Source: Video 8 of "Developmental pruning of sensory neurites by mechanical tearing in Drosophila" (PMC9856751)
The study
During metamorphosis, class IV dendritic arborization (c4da) sensory neurons lose their larval dendrites, which are cut off close to the cell body. The authors use live imaging and genetics to ask how this severing happens and whether mechanical factors play a part.

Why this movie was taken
To film c4da neuron and epidermis at a fast time scale in a live pupa at 10 h after puparium formation, around pupal ecdysis. The neuron carries ppk-CD4::tdtomato (apparently magenta); mitochondria of epidermal cells carry UAS-mito::GFP driven by A58-GAL4 (apparently green). The paper does not state the display colours, nor what the broad magenta area at the left is. No ecdysis-blocking manipulation is mentioned. One panel, a single confocal plane (40x objective), 1 s intervals for 10 min; the file has 600 frames but only about 299 distinct images, so many are repeats. No clock or scale bar is visible in the first and last frames. The mitochondrial patterns were used for spatiotemporal image correlation.

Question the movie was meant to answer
How, if at all, do the epidermis and the neuron move at this stage, on a scale of seconds?

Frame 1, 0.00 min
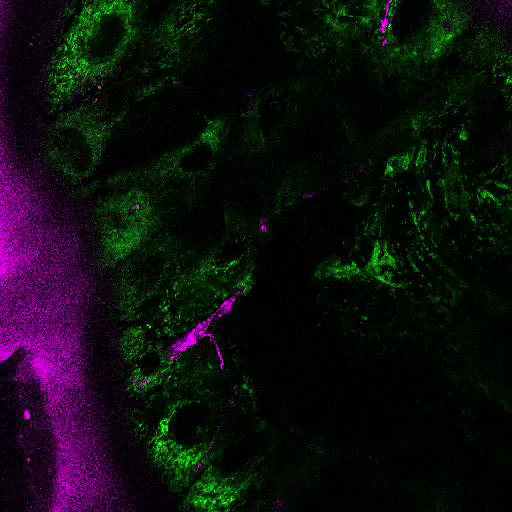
The c4da neuron spreads its sensory dendrites in a thin layer beneath the larval epidermis, attached to the basal side of the epidermal cells and the matrix there, so movement of the sheet can be passed on to the neurites. In other work, ecdysone after puparium formation makes the proximal dendrites lose microtubules and thin before they sever, and pupal ecdysis brings strong body-wall muscle contractions. The experiment asks whether tissue motion at this stage reaches the neuron, using epidermal mitochondria as trackable texture.

At the start, the epidermal cells look intact. Mito::GFP fills their cytoplasm as a fine network around large dark ovals, probably the big nuclei of larval epidermal cells, while in the tissue farther from the broad tdTomato-channel area the mitochondria line up in streaks, perhaps because those cells are stretched or folded. The patchy signal suggests a curved sheet crossing the focal plane. CD4::tdTomato marks a thick, uneven neuronal segment with one slender side branch, plus separate pieces elsewhere. These gaps cannot be read as severing, since neurites may simply leave the plane. The broad area could be cuticle or pupal case autofluorescence, but its identity is unknown. One frame cannot show whether anything is moving.

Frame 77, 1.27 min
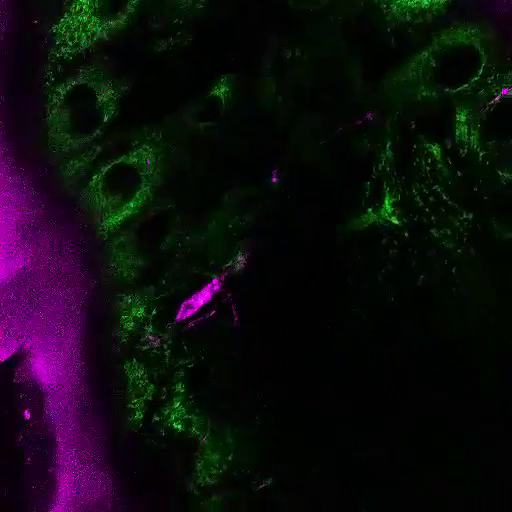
The epidermis and c4da neuron are moving back and forth together, so tissue motion does reach the neuron. The mitochondria-filled cells and CD4::tdTomato structures shift the same way, nearly return to their starting arrangement by 0.64 min, make their largest excursion by 0.85 min, then come back and are displaced again. The broad tdTomato-channel area keeps its outline and position, which argues against stage drift and fits a fixed pupal case. Body-wall muscle contractions, perhaps also pumping body fluid, probably drive the sliding, though muscle is not labelled.

The thick segment noted earlier is probably the cell body: its swollen end repeatedly shows a dark, nucleus-like hollow. Its disappearance at 0.85 min and later return show that tissue also moves through the focal plane; likewise, the side branch fades and reappears, so these gaps are not severing. Epidermal landmarks shift by unequal amounts, which may mean the sheet deforms, but out-of-plane motion could mimic this. Force on the neurites remains unmeasured.

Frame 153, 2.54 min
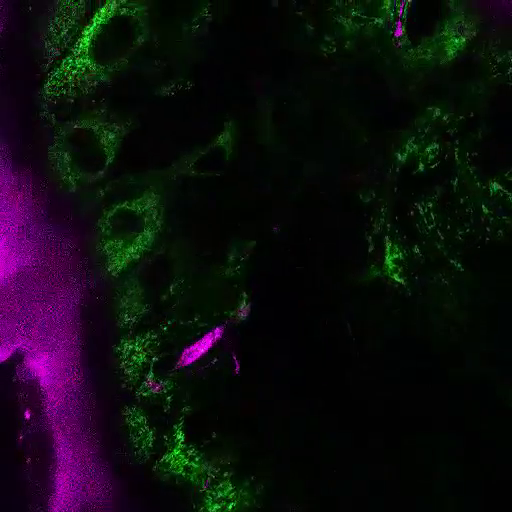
The body wall makes a strong inward pull and springs back within seconds, carrying the epidermis and c4da neuron with it. After staying nearly still until 1.49 min, the tissue slides along the fixed border by 1.61 min. From 1.64 to 1.67 min the epidermis beside the neuron peels off the border, opening a dark gap about a third of the field wide, and cells farther along follow about 2 s later. By 1.69 min cells line the border again. Such speed suits a regional body-wall contraction that then relaxes, not crawling or growth, and the gap is probably fluid-filled. The tissue then presses toward the border by 1.91 min, swings away by 2.12 min, is near its earlier arrangement at 2.32 min and is displaced along the border again at 2.54 min.

The cell body leaves the plane during the pull and again as the tissue presses toward the border, perhaps because the curved sheet rolls out of focus. It is back with its side branch joined by about 2.02 min, so neither movement severed that connection. In the slide before the pull, the cell body and nearby border cells move by similar amounts, which fits mechanical coupling; the streaky tissue farther in moves about a third more, hinting at strain, although tilt could do the same.

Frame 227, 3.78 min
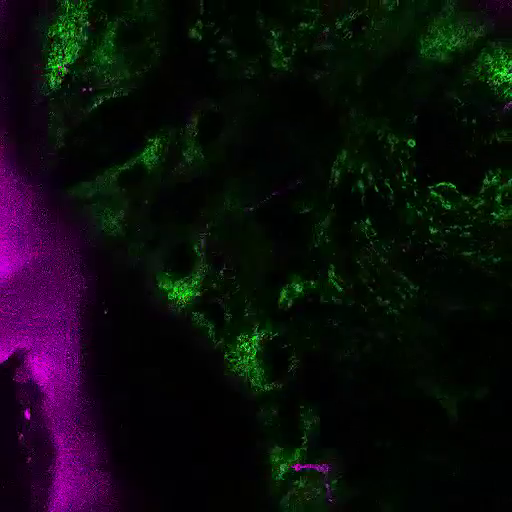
The epidermis and c4da neuron first slide out and back together, then are pulled hard inward. From 2.96 min they drift slightly, swing away from the border and back between about 3.18 and 3.31 min, and slide along it by 3.58 min. Over that net slide the cell body and the border epidermal cells move by nearly equal amounts, and the streaky tissue farther in by slightly more. This suggests tight coupling near the border; the small excess farther in may be strain or tilt. The nucleus-like hollow and the side branch alternate in visibility, so tissue is also moving slightly in depth.

The wall then slides back and, at about 3.75 min, still lines the border. Within about 2 s, by 3.78 min, the epidermal edge beside the neuron has withdrawn obliquely from the unmoved border and reopened a dark gap, while cells farther along still touch it. This second strong pull is probably another regional body-wall contraction that narrows or bends the body inside its case; the gap may hold fluid, though rolling through the focal plane could contribute. The cell body is no longer visible; a bent CD4::tdTomato neurite now lies beside the displaced epidermal cells, but its parent neuron is uncertain, and severing cannot be inferred.

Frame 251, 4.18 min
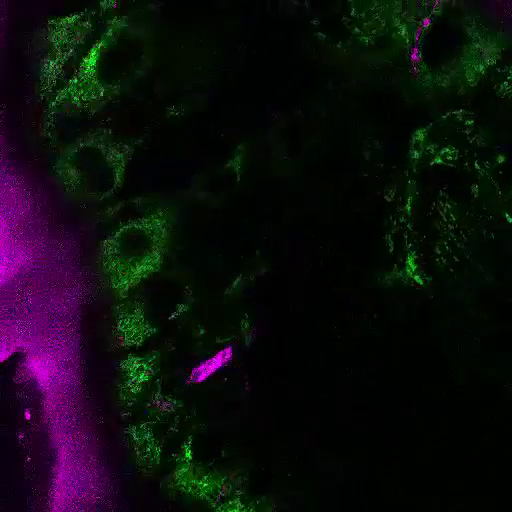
The epidermis springs back after the inward pull, and the c4da neuron returns with it. Within about 4 s the epidermal edge closes most of the gap along the unmoved border, and by 3.98 min the thick neuronal segment is back in view with its slender side branch attached. That strong pull therefore did not sever this visible connection. Such fast recovery suits a contraction relaxing, with body fluid pressure or tissue elasticity probably pushing the wall outward.

The tissue then rests until 4.11 min before sliding again along the border by 4.18 min. The neuronal segment and neighbouring epidermal cells move by similar amounts, supporting mechanical coupling, while the streaky tissue farther away also shifts more strongly away from the border. This may be strain, or tilt. Nucleus-like hollows now appear in other epidermal cells, and the segment becomes a short solid bar without its branch, so the focal plane probably cuts both differently; this is not evidence of pruning.

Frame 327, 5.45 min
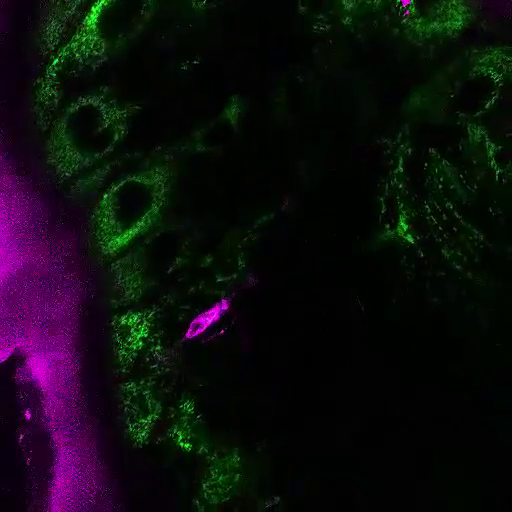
The body wall goes through another full cycle of displacement and recovery, carrying the epidermis and c4da neuron with it. The tissue slides along the fixed border by 4.40 min, nearly rests until 4.60 min, then within about 2 s presses toward the border by 4.82 min. From about 4.92 to 5.03 min the epidermis farther along the border draws away from it while cells beside the neuron stay against it, so the wall probably rocks inside its case. It has swung away beside the neuron by 5.23 min and slides back along the border by 5.45 min, probably through successive muscle contractions and relaxations.

The cell body travels nearly in step with neighbouring epidermal cells, but the streaky tissue farther in comes closer to it before the swing toward the border and lies farther away at 5.23 min. This could be compression and stretch, although tilt remains possible. The cell body again leaves the plane during the swing, leaving thin CD4::tdTomato neurites among the epidermal cells, then returns with its branch joined at 5.13 min and later with a clear nucleus-like hollow, strengthening its identification. The branch shows only as specks at 5.45 min, when the hollow is in view; depth changes could explain this, so severing cannot be claimed.

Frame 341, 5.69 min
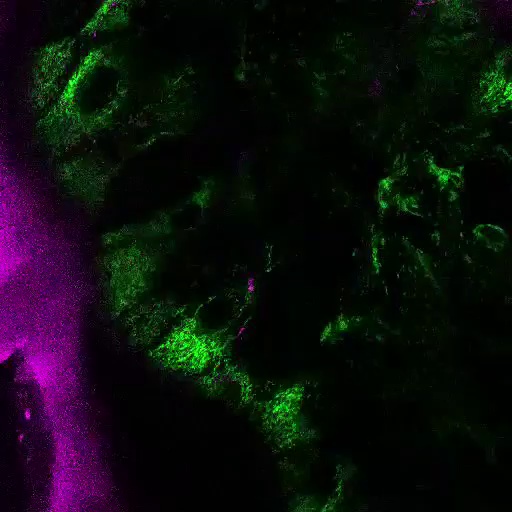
The body wall rests for several seconds, then undergoes a third strong inward pull much like those near 1.66 and 3.78 min, so this is a recurring movement. The epidermis and c4da neuron hardly move until 5.60 min, slide along the fixed border by 5.65 min, and about 2 s later the epidermis has peeled away from part of it, reopening the dark gap. Farther along, epidermal cells stay beside the border and mainly slide, so the wall probably bends or narrows locally, as a regional muscle contraction would do.

The side branch, only specks at 5.45 min, is faintly visible by 5.57 min and clearly joined to the cell body at 5.65 min, so the earlier break was a focal-plane effect. As the branch appears, the nucleus-like hollow disappears, fitting a depth shift. At 5.69 min the cell body is out of view, leaving only CD4::tdTomato neurite pieces near the displaced epidermis; severing cannot be judged. The streaky mitochondria now look clumped, perhaps from folding or a new plane.

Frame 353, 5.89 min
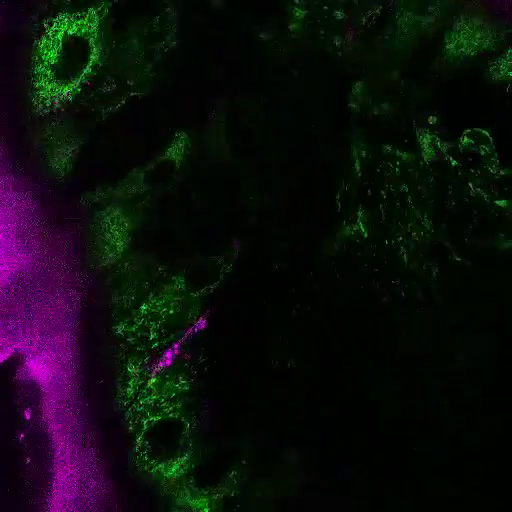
The body wall completes the third inward pull and springs back, taking the epidermis and c4da neuron with it. The dark gap is widest about 2 s after the last note, then closes over roughly 6 s, and by 5.82 min epidermal cells again line the fixed border. By 5.89 min they are sliding along it. The nucleated epidermal cell farther along the border is displaced most at 5.75 to 5.79 min, when the gap is already shrinking. In the pulls near 1.66 and 3.80 min, too, the gap opened beside the neuron 2 to 3 s before cells farther along left the border. This repeated lag could mean a contraction travelling along the body, as one-sided waves do in pupal ecdysis in other work (PMC8331185), or tissue tilting as fluid shifts.

At the widest gap, only thin CD4::tdTomato neurites show among the withdrawn cells. The thick neuronal segment returns at 5.82 min with its side branch still joined, so this pull did not sever that connection either. The segment then looks split at 5.85 min and continuous again 2 s later, so that break was a focal-plane effect. The clumped mitochondria are streaky again, so their clumping was reversible, fitting folding or depth change rather than mitochondrial remodelling.

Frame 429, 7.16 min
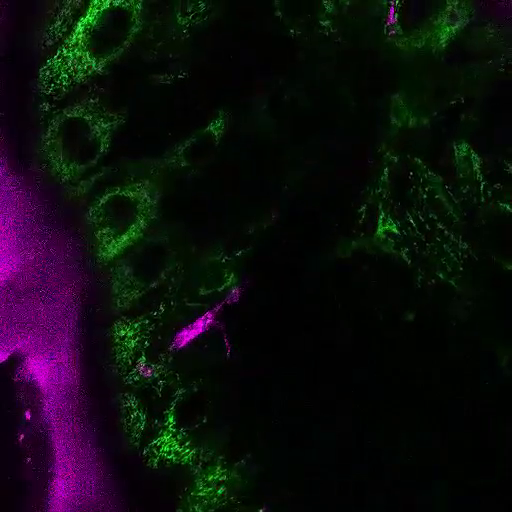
The body wall makes a brief, shallow pull beside the neuron, then withdraws at the other end of the border, so the epidermis and c4da neuron are loaded from more than one direction. The tissue moves away from the fixed border and slightly along it by 6.30 min, eases back a little by 6.52 min, then slides the opposite way along it by 6.74 min. At 6.76 to 6.77 min the cells beside the neuron leave the border, opening a gap much narrower than before, and are back by 6.79 min. From 6.89 to 6.99 min the epidermis farther along peels well away for about 7 s while cells beside the neuron stay close to the border; by 7.06 min cells line it again. Separate regional contractions probably rock or bend the body inside its case.

The cell body and the streaky tissue end displaced by nearly the same small amount from their 6.10 min positions, so the tissue recovers almost elastically, with little lasting strain between them. The cell body shows its hollow with only branch specks at 6.30 and 6.52 min, looks broken at 6.74 min, returns with its branch joined by about 6.81 min and is largely out of the plane at 6.94 min. At 7.16 min it is continuous with its side branch joined, so this visible connection survived both movements.

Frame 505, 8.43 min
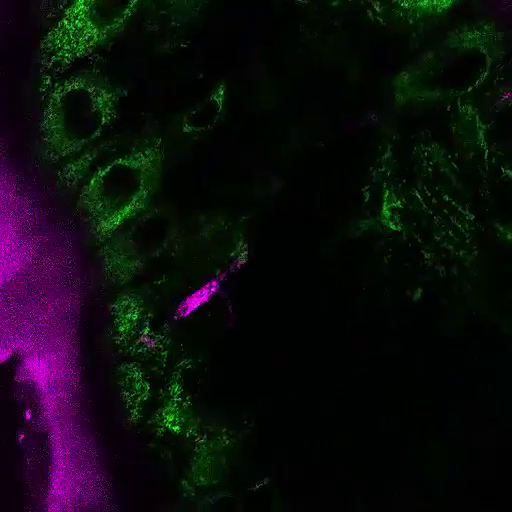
The body wall mainly slides back and forth along the fixed border, carrying the epidermis and c4da neuron with it, and no reopened gap is seen. After modest reversals at 7.37 and 7.58 min, the tissue settles by 8.01 min, swings far along the border by 8.21 min, then reverses past its 7.16 min position by 8.43 min. Muscle contraction and fluid shifts probably still drive this motion, perhaps here moving the body lengthwise more than narrowing it.

During the largest slide, the cell body, nucleated border epidermal cell and distant streaky tissue move nearly equally, so most is shared translation rather than stretch. A small CD4::tdTomato-positive patch among the epidermal cells also keeps almost the same spacing from the cell body's tapered end during the smaller slides. The side branch is clearly joined at 7.58 and 7.79 min, then dims as the nucleus-like hollow strengthens at 8.21 min, again fitting a depth shift. At 8.43 min it is only faint, so severing cannot be inferred.

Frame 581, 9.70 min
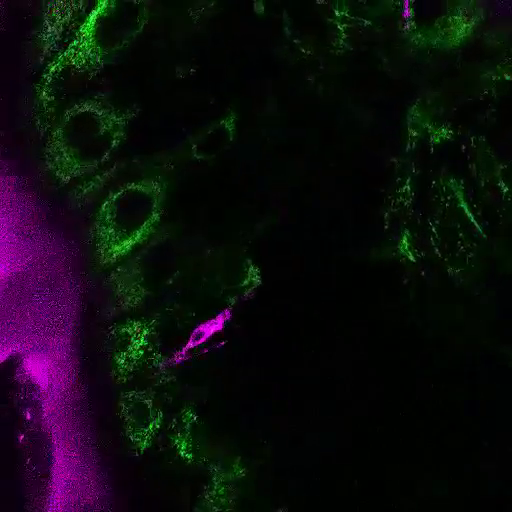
The body wall makes another strong inward pull and recovers, the fifth if the shallow one near 6.77 min is counted, so the pulls recur roughly every one to two minutes. The tissue slides only slightly along the fixed border until 8.65 min. At 8.83 to 8.85 min the epidermis beside the neuron peels far from the border, opening a wide dark gap, while cells farther along stay nearer to it; by 8.88 min the gap has closed. A regional contraction probably causes this. Cells farther along then draw off the border at about 8.95 to 9.00 min while those beside the neuron hug it, again as if the wall rocks. Cells line the border by 9.06 min; the tissue slides far along it by 9.28 min, returns by 9.48 min and slides again more modestly.

The neuronal segment is out of view during the pull and early recovery, then reappears by about 9.13 min with its side branch joined, so the branch survived this pull too. At 9.28 min the cell body shows its nucleus-like hollow and only branch specks, and at 9.48 min the branch is clearly joined again. At 9.70 min the hollow returns and a broken CD4::tdTomato line lies beside the cell body, again fitting a depth shift rather than severing. Repeated movement alone has not visibly cut this branch.

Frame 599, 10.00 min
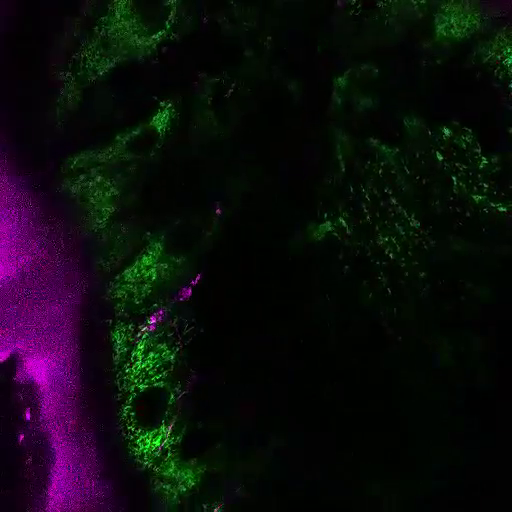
The body wall makes a sixth inward pull, about a minute after the fifth, and springs back within seconds, so the c4da neuron is still being moved together with the epidermis as filming ends. The tissue first slides along the fixed border with the cell body intact. At 9.78 to 9.82 min the epidermis beside the neuron peels away, opening the wide gap, and by 9.85 min cells line the border again. From 9.90 min the neuron end moves little, as if a regional contraction had relaxed, but from about 9.95 min cells farther along begin to draw off the border, the rocking seen earlier.

A thin CD4::tdTomato neurite now lies along the inner edge of a nucleated epidermal cell, consistent with close attachment to the epidermis. The hollow cell body is not recognisable; two separate neuronal pieces persist to the end. Nearly the same view, pieces near the border with nucleated epidermal cells beside them, appeared at 5.03 min, and the whole segment with its side branch came back within about 6 s. The present gap is therefore most likely another focal-plane effect, though the film ends before the segment returns. Across the movie, motion clearly reaches the neuron, but its force and its role in pruning are not measured.

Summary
The c4da neuron lies against the basal side of the epidermis, so movement of the body wall carries it along. Throughout the 10 min, mito::GFP-filled epidermal cells and the CD4::tdTomato-marked neuron slid together, beside a border that stayed fixed and is probably the pupal case. Quiet spells of seconds alternated with reversing slides, and by 0.85 min a large excursion had already taken the cell body out of view. Six inward pulls were seen beside the neuron, near 1.66, 3.80, 5.72, 6.77, 8.85 and 9.80 min, the one at 6.77 min much shallower. In each, the epidermis withdrew from the border and opened a dark gap, then returned within seconds. At other times, most strongly at 6.94 min, it withdrew from the opposite end of the border while the neuron end stayed close, as if the body rocked in its case. Local body-wall contractions probably pull the wall in, and fluid pressure or tissue elasticity pushes it back, though neither muscle nor fluid was labelled. The neuron's side branch was seen joined after the first five pulls, for example at 7.16 min. It was not identifiable at 10.00 min, when only separate neuronal pieces lay in the plane; a similar view at 5.03 min was followed by the branch's return, so a focal-plane effect is likely, but its final state is unknown.

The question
Yes, the epidermis and neuron move, repeatedly and together, with large displacements within seconds. The movie answers this clearly for motion in the plane. The 0.00, 3.78 and 5.69 min frames show displacement and withdrawal beside an unmoved border, which argues against stage drift, and 7.16 min shows near-complete recovery. Coupling is well supported because the cell body and neighbouring epidermal cells usually shift by similar amounts; the streaky tissue farther in often moves somewhat more. Whether they slip or stretch relative to each other is answered only partly: a single plane through moving, tilting tissue loses the cell body during the pulls. Force, and any role of motion in severing, are not measured.

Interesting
1. The pulls recur irregularly, about one to two minutes apart, and withdrawals at the two ends of the border often come at different times. This could reflect a patterned ecdysis motor programme acting region by region; in other work, pupal ecdysis includes one-sided contractions that alternate left and right (PMC8331185). I am confident of the recurrence, not of the cause. Calcium imaging of muscle and motor neurons, or silencing the motor neurons, would test it.

2. In the first three pulls the gap opened beside the neuron about 2 to 5 s before cells farther along the border were displaced most, as at 5.69 and then 5.75 to 5.79 min. This could be a travelling contraction or fluid-driven tilt. I am fairly confident of the order, but not of the mechanism, since later pulls were too brief or shallow to show it well. Fast wide-field imaging of several segments would separate these.

3. The side branch remained joined through at least five pulls, so a single pull may not be enough to cut it. Severing may need prior weakening or accumulated load. I am fairly sure it survived, but unsure why. Fast volumetric imaging through severing, with microtubule and tension reporters and with contractions blocked, would test this.

